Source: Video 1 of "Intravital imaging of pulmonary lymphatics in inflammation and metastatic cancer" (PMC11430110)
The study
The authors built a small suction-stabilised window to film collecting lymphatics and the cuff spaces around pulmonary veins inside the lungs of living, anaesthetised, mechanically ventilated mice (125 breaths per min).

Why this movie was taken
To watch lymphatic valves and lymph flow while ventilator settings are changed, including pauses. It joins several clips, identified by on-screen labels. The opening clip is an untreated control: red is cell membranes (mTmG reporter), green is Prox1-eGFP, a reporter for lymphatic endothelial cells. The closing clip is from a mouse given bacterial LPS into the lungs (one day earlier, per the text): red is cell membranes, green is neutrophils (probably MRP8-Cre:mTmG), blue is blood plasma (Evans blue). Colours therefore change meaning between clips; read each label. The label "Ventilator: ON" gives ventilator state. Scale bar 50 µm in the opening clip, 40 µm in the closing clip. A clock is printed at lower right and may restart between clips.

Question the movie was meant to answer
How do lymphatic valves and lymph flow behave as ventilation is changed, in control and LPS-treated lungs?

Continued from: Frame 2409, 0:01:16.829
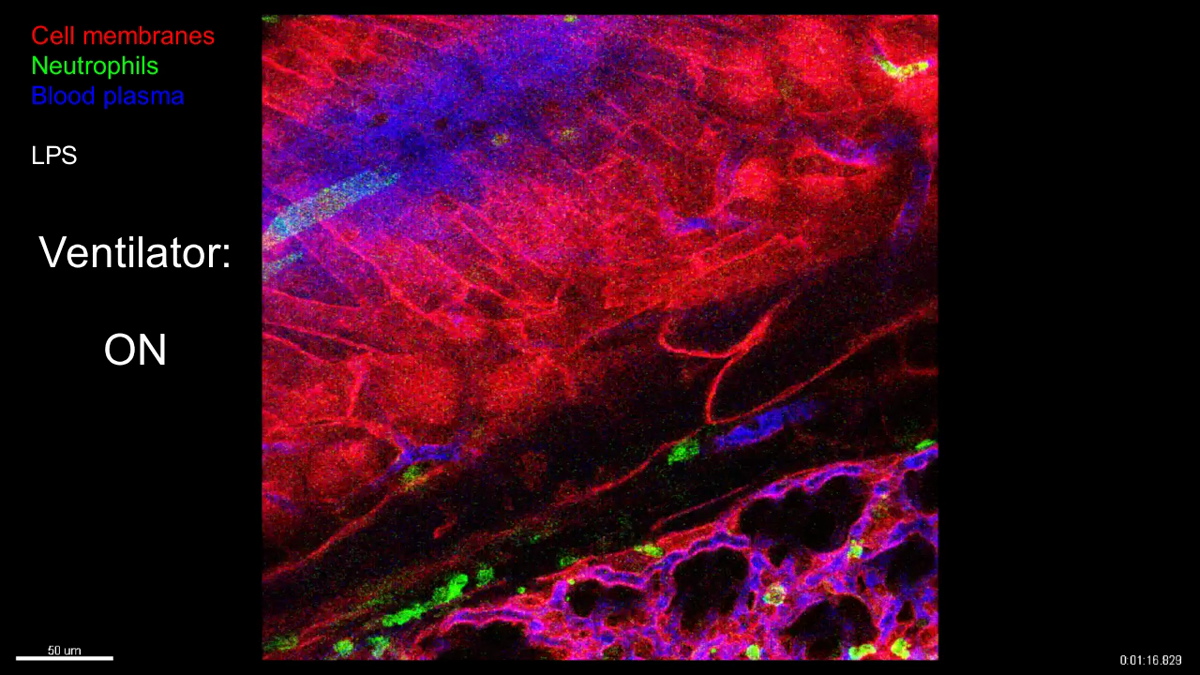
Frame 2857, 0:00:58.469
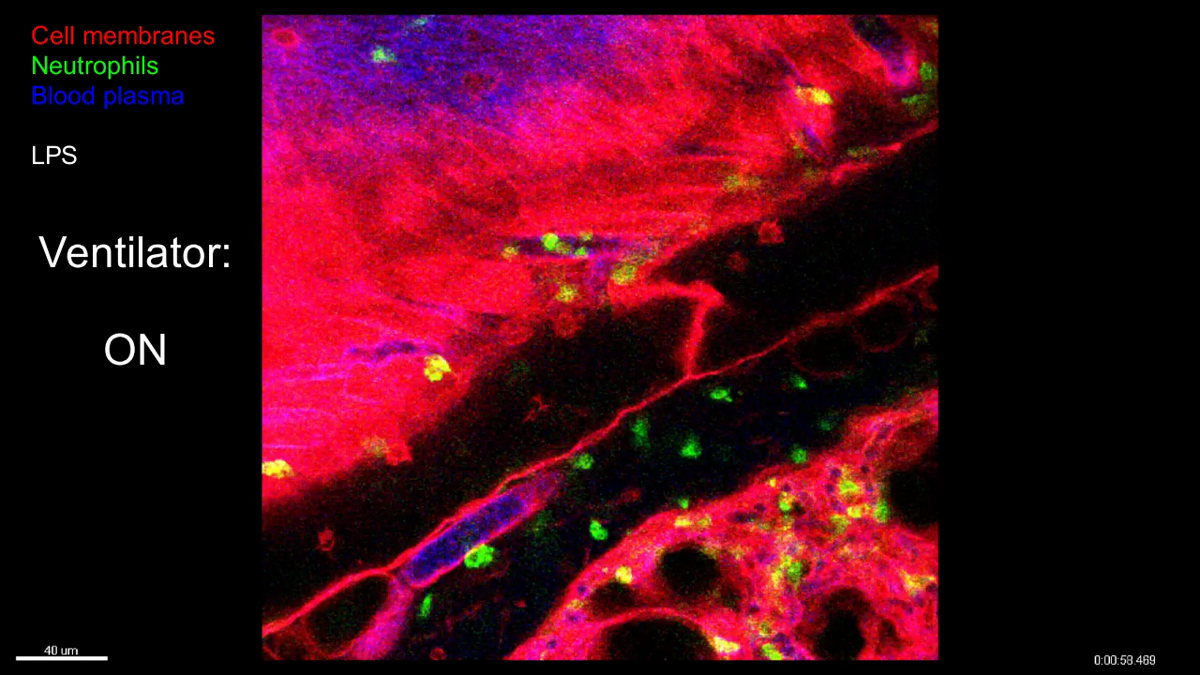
This is a different LPS-inflamed field, and its lymphatic passes single leukocytes while the lung is ventilated. One membrane-labelled cell lies upstream at 0:35.4 and a stretched one just beyond the leaflets at 0:36.2; another is upstream at 0:42.8, just past the tips at 0:43.2, and farther on by 0:44.4. The first nearly halts downstream, then moves on at about 50 µm/s, so flow is pulsed.

The leaflets change between three shapes: upright with tips meeting, the lower one leaning downstream with tips barely touching or narrowly apart, and bowed upstream with longer contact. The bow, as at 0:44.0 and 0:53.8, comes when a larger alveolar air space is in the plane, so tidal strain probably raises back-pressure then.

Two round, membrane-labelled, neutrophil-marker-negative cells just downstream keep their places while others pass, as does an irregular cell upstream, so they are probably leukocytes adhering to the endothelium.

Neutrophils are scattered through the cuff, crowded in the septa and queued in a small vessel of the vein wall, all largely static, suggesting tissue retention and intravascular arrest. The cuff's faint plasma signal may reflect leakage. The thin-walled rings beside the lymphatic are perhaps adipocytes.

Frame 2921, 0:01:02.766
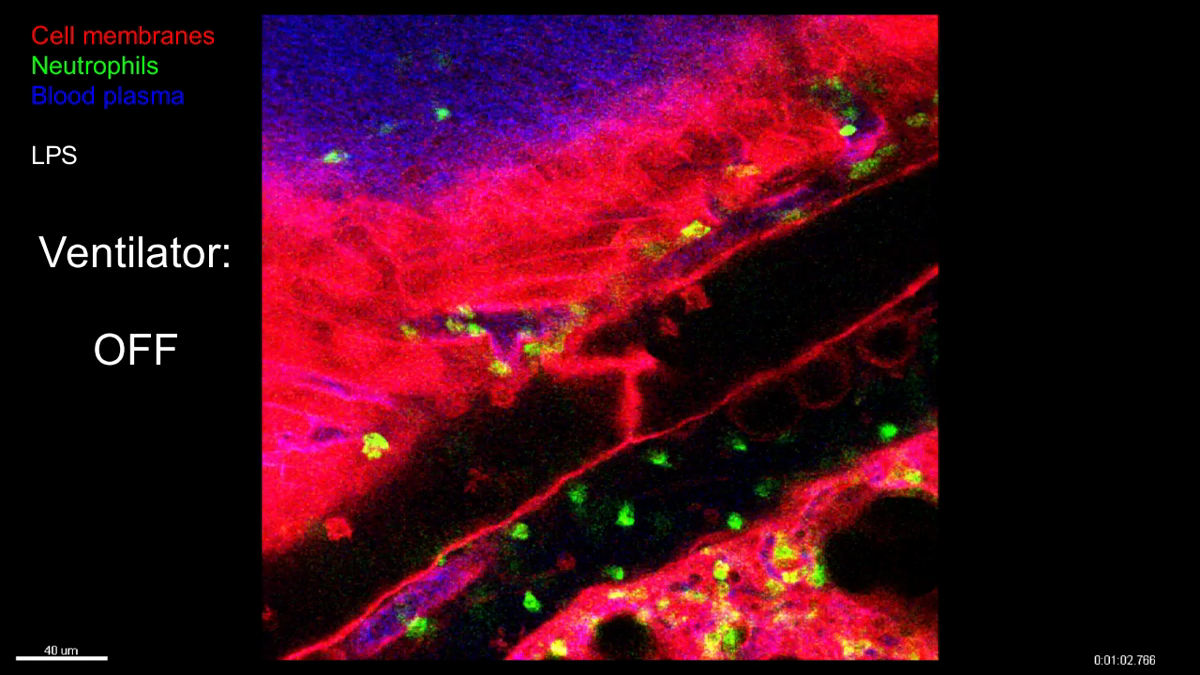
The valve in this LPS-inflamed lung keeps alternating between opening and sealing until ventilation stops. Its leaflet tips part narrowly at 1:00.0 and 1:00.4, with the lower leaflet leaning downstream; by 1:01.2 they bow upstream and seal over a longer contact, so pressure across the valve probably reverses within a second or so. Bowing now comes without the larger air space in the plane, and a similar septal arrangement accompanies parted tips at 1:00.0. Air-space position alone therefore does not predict valve state; leaflet lag is a likely reason.

Once the ventilator is off, from 1:01.6, the bow disappears and the leaflets rest straight with tips touching, as they did at 0:59.2 with the septa similarly placed. Loss of tidal back-pressure probably explains this, and the pause may hold the lung near one point of its normal cycle.

Vein neutrophils still change position during the pause, so intravascular movement continues. The paired cells downstream stay put even when the valve opens, supporting adhesion; no luminal cell clearly traces lymph flow here.

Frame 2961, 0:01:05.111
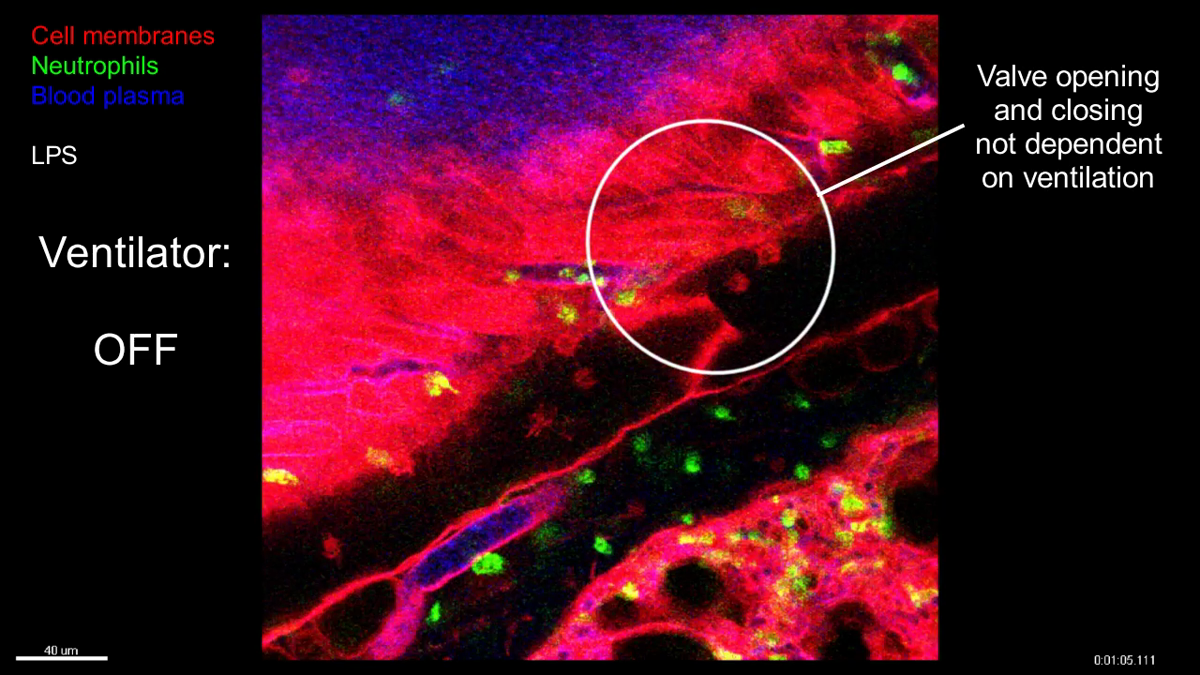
The lymphatic valve in this LPS-inflamed lung opens and closes with the ventilator off, which supports the authors' caption and corrects my view that the leaflets simply rest straight during the pause. From tips touching at 1:02.8, the lower leaflet leans downstream and the tips part by 1:03.2. They stay parted to 1:03.9, meet again at 1:04.3, and are narrowly apart at 1:04.7 and 1:05.1.

The vein wall probably supplies the drive. In both closed views its small plasma-filled vessel looks broad and funnel-shaped; in the open views it is thinner and the wall is displaced. Heartbeat or contraction of the vein's cardiomyocytes could therefore squeeze the adjacent lymphatic, although views 0.4 seconds apart skip beats. The strong upstream bow does not appear here, so ventilation may add extra back-pressure.

Gradual tissue drift perhaps reflects deflation. The paired downstream cells and cuff neutrophils hold their places, so lymph flow remains unmeasured.

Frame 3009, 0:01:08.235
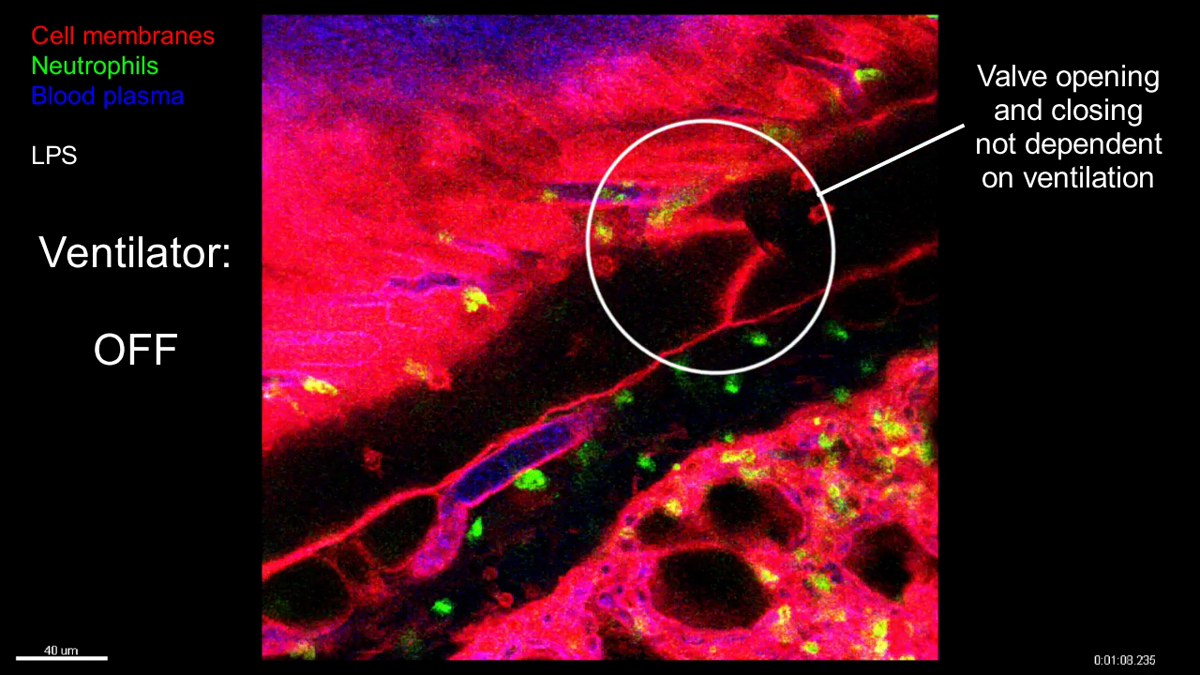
The lymphatic valve keeps cycling several seconds into the pause, so a sustained drive other than ventilation moves it, not just a brief settling of the lung. From narrowly parted at 1:05.1, the leaflets meet as straight struts at 1:05.9, and the lower leaflet then swings downstream until the tips part by 1:06.7. They are sealed again at 1:07.5, and by 1:08.2 the lower leaflet leans downstream with a narrow gap.

Both clearly sealed views coincide with the broad, funnel-shaped plasma-filled vessel in the vein wall, and both parted views with a thin one. This arrangement has returned at every fourth view, about 1.6 seconds, since early in the pause. A steady heartbeat, several times faster but sampled slowly, would produce such a pattern, as would a truly slow rhythm such as gasping.

Lymph probably still moves forward. A round membrane-labelled cell upstream advances toward the valve between 1:05.1 and 1:05.5, and an extra cell stands beside the downstream pair by 1:06.3; it is carried slowly on, lying farther from the leaflets at 1:08.2. The crossing itself was not caught, and the drifting tissue means a changed optical plane remains possible. Cuff neutrophils move with the wall, as retained cells would.

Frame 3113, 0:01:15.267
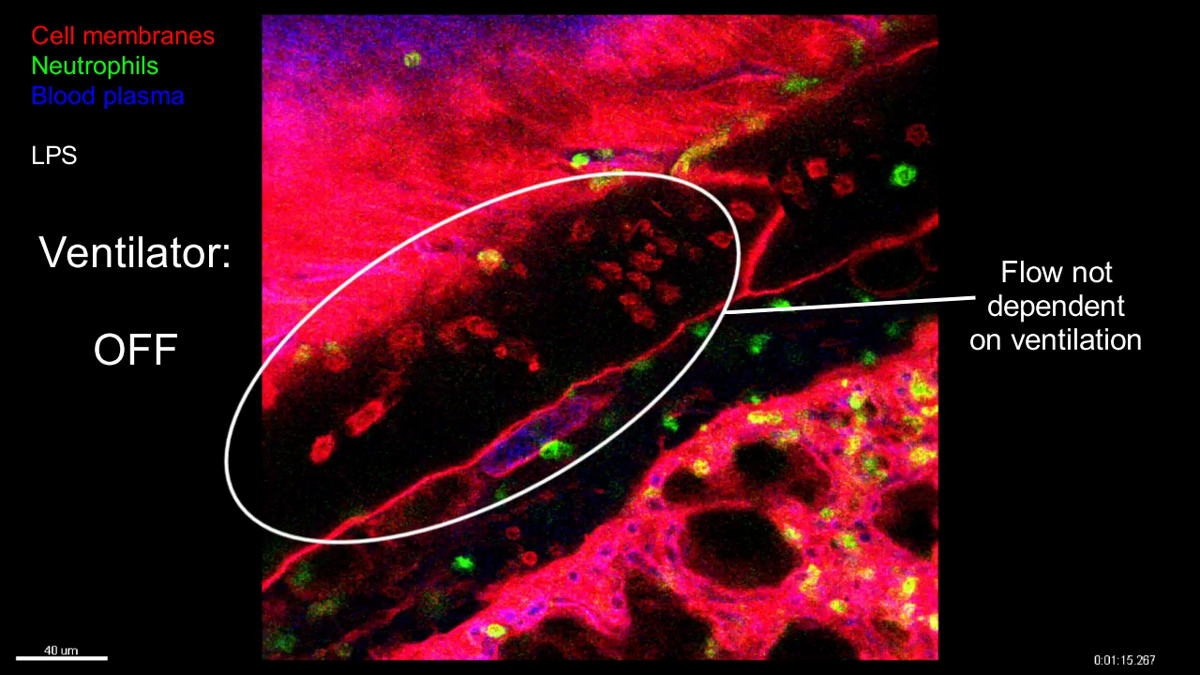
Lymph flows forward with the ventilator off, and leukocytes now trace it. The upstream lumen is nearly empty until 1:12.9, when a few membrane-labelled cells enter far from the valve, some stretched along the vessel as fast-moving cells look during scanning. By 1:14.1 many occupy the upstream segment, and by 1:15.3 a group gathers near the valve while others lie beyond it. The leading cells probably travel at more than 100 µm/s.

Most lack the neutrophil marker and are probably mononuclear leukocytes, but a single luminal neutrophil marks a crossing: it lies upstream of the valve at 1:14.9 and beyond it at 1:15.3, having moved roughly 100 µm. Inflammatory neutrophils can therefore leave by lymph.

The flow is pulsed. The leaflets bow upstream and seal at 1:13.3 and 1:14.9, when luminal cells look round, while cells look stretched at 1:12.9 and 1:14.5, when the alveoli shift, and the tips are narrowly apart at 1:15.3. Strong closing back-pressure therefore does not need ventilation. The alveolar arrangement recovers after each shift while the cells persist, so a changed optical plane is an unlikely explanation. Arrival as a group suggests release from upstream, possibly driven by the vein wall. Cuff neutrophils stay put.

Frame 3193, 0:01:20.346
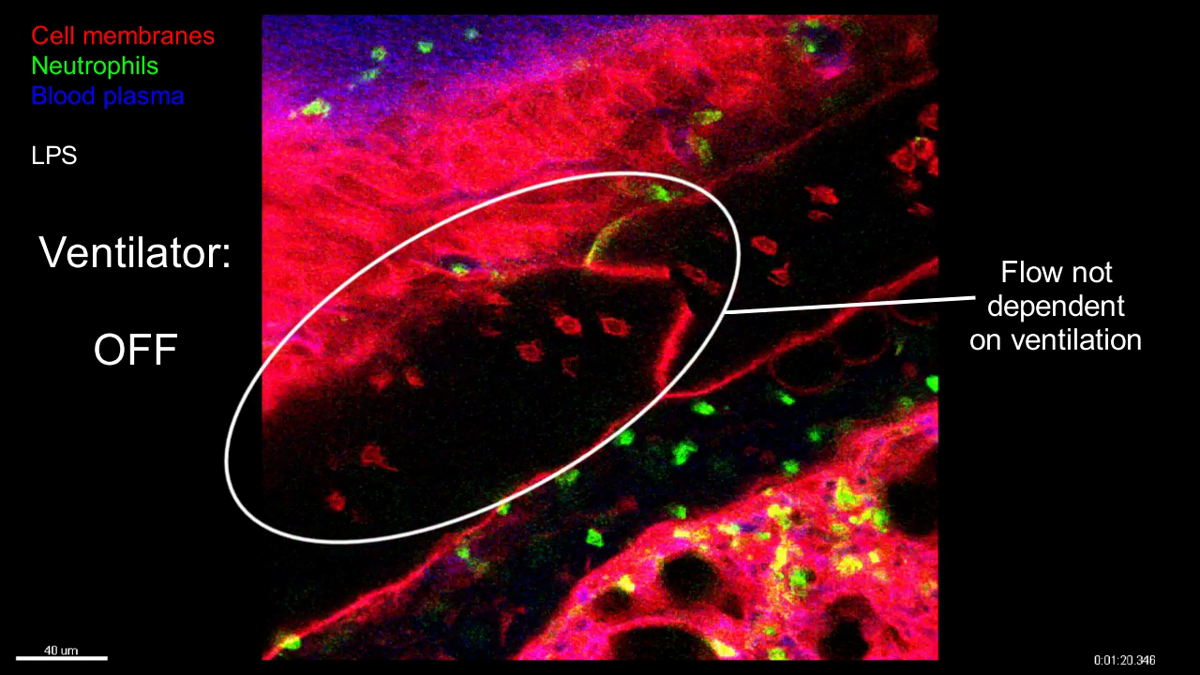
Lymph moves in pulses through the LPS-inflamed lung's lymphatic while the ventilator is off, and the valve's state matches those pulses. At 1:16.0 and 1:18.8 the lower leaflet leans downstream and many luminal leukocytes look stretched or flattened, as cells moving quickly during a scan do. At 1:17.6 the leaflets bow upstream and seal, and the cells look round, so flow has probably slowed or stopped. By 1:20.3 the tips are clearly parted, with an elongated cell at the gap and others beyond it, further evidence that leukocytes cross the valve.

The sealed bow recurs during the pause, so strong closing back-pressure is a regular part of the cycle without ventilation. The alveoli shift similarly in both fast-flow views, which fits heartbeat or vein contraction as the pump, though these views skip beats and cannot separate the two.

New leukocytes keep replacing earlier ones, so delivery from upstream continues. The downstream luminal neutrophil is gone by 1:16.0, probably carried on, while cuff neutrophils mostly move with the tissue.

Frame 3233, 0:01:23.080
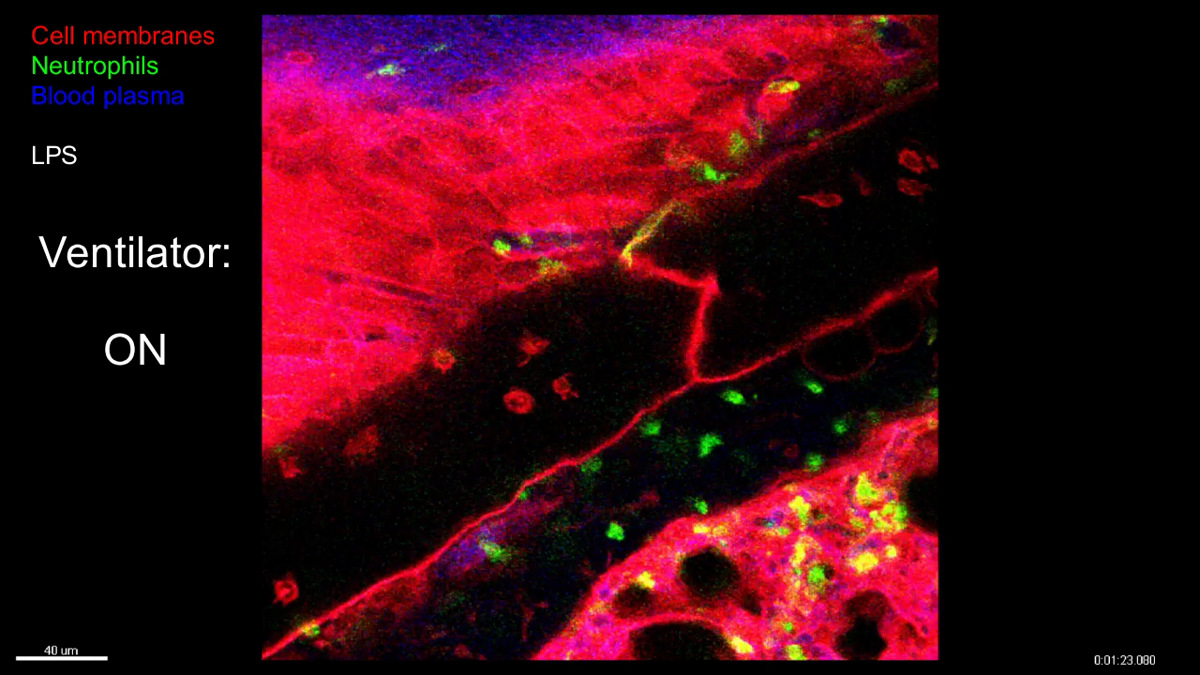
Lymph keeps moving leukocytes through the LPS-inflamed lung's lymphatic as ventilation resumes, and the valve keeps cycling. The tips, clearly parted at 1:20.3, meet or nearly meet by 1:20.7, with a cell just beyond them. Once the ventilator is on, they stand narrowly apart from 1:21.1 to 1:22.7, then close at 1:23.1. Luminal cells change position between views on both sides of the valve, and some upstream look stretched at 1:22.7 but rounder once it closes, which fits flow pulsing with valve state.

The strong upstream bow does not return with ventilation, so lymph arriving from upstream is probably keeping trunk pressure high enough to limit closing back-pressure. The vein-wall vessel is mostly thin while the tips are parted and broader at 1:23.1, again pointing to a vein or heartbeat drive, although closure at 1:20.7 lacks the broad shape. The cuff narrows at 1:22.7, so tidal strain is probably added to that pump, but these views cannot show whether it speeds flow. Cuff neutrophils keep their arrangement, as tissue-retained cells would.

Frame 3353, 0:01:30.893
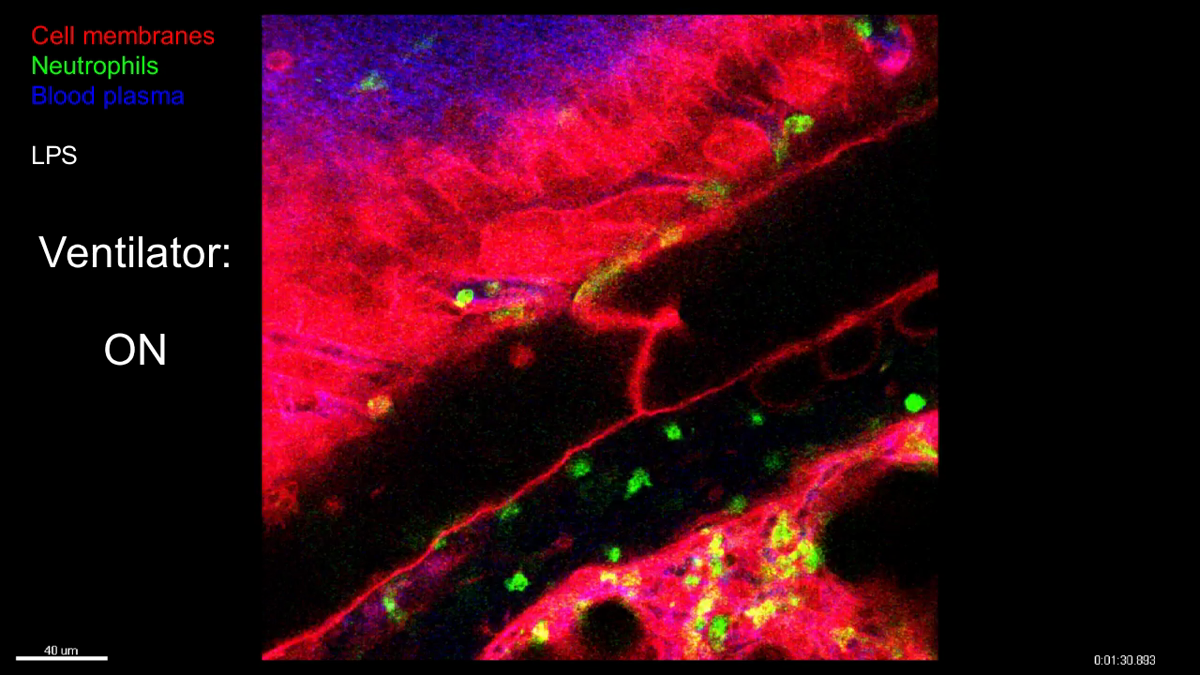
The pulse of leukocytes is draining out of the LPS-inflamed lung's lymphatic, while its valve keeps opening and closing with ventilation. At 1:24.3 the tips are clearly parted, with a cell just beyond them and an elongated one upstream. The leaflets bow strongly upstream and seal at 1:25.9, and are sealed in many later views, but they part widely, by more than 10 µm, at 1:28.6 and 1:30.1, each time with the cuff narrowed. Emptying of the trunk therefore has not stopped the valve from opening. By 1:30.9 the lumen is nearly empty, with only a few cells upstream.

One round cell shows how the valve gates flow. It waits upstream of the sealed leaflets at 1:25.9 and 1:26.2, lies just past the tips at 1:26.6, and is progressively farther downstream until 1:29.3. It therefore goes through quickly, about 70 µm in 0.4 seconds, then drifts forward at about 40–50 µm/s, slower than the first arrivals.

The vein-wall vessel is again thin at the widest opening. Cuff neutrophils keep their arrangement.

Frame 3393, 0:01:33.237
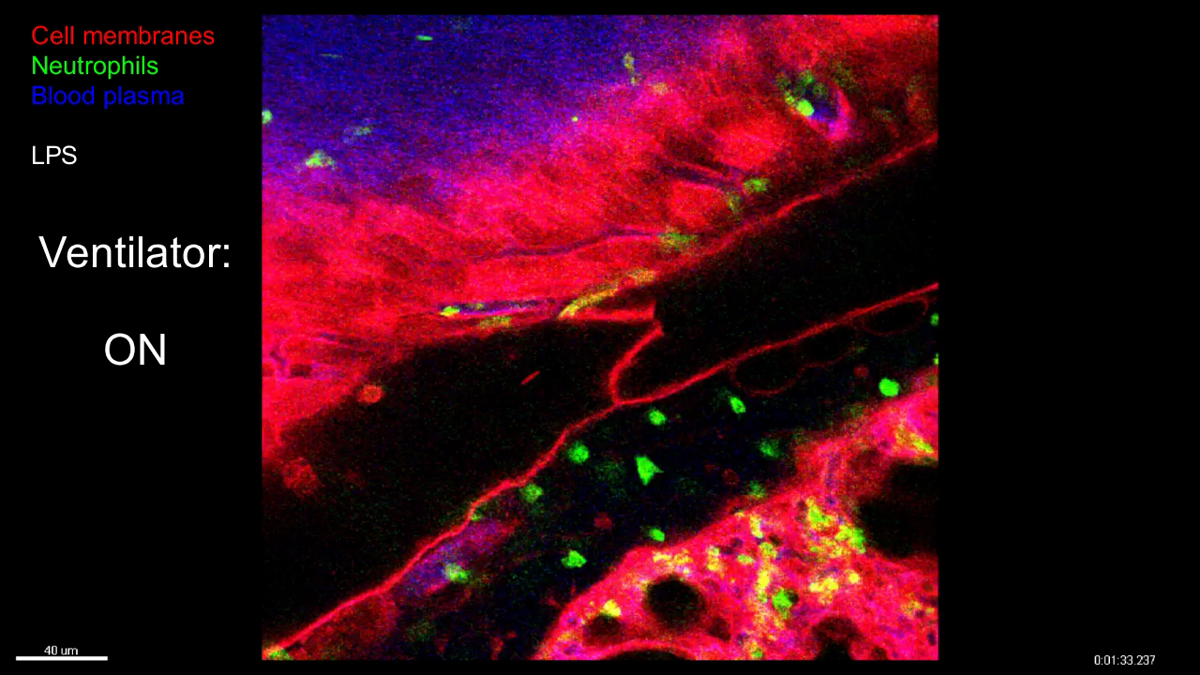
With the leukocyte pulse past, the LPS-inflamed lung's lymphatic valve still cycles. The leaflets are bowed upstream and sealed at 1:30.9, straighten by 1:31.3 with the lower one leaning downstream, seal again at 1:32.1 and 1:32.5, then lean again to 1:33.2. In the leaning views the tips barely touch or stand narrowly apart, never clearly open, suggesting only weak or brief forward pressure from a nearly empty trunk.

The sealed views coincide with a larger air space near the cuff and a broad vein-wall vessel, while that vessel is thinnest when the lower leaflet leans most. Tidal strain and vein motion thus change together, and views 0.4 seconds apart cannot separate them.

Two cells along the vein-side wall stay near their places and are probably adherent. At 1:33.2 one of them is replaced by an elongated membrane-labelled body close by, as also happens in an earlier leaning view. That body is probably the same cell, flattened or cut differently as the vessel narrows, so it does not show moving lymph. Cuff neutrophils again move only with the tissue.

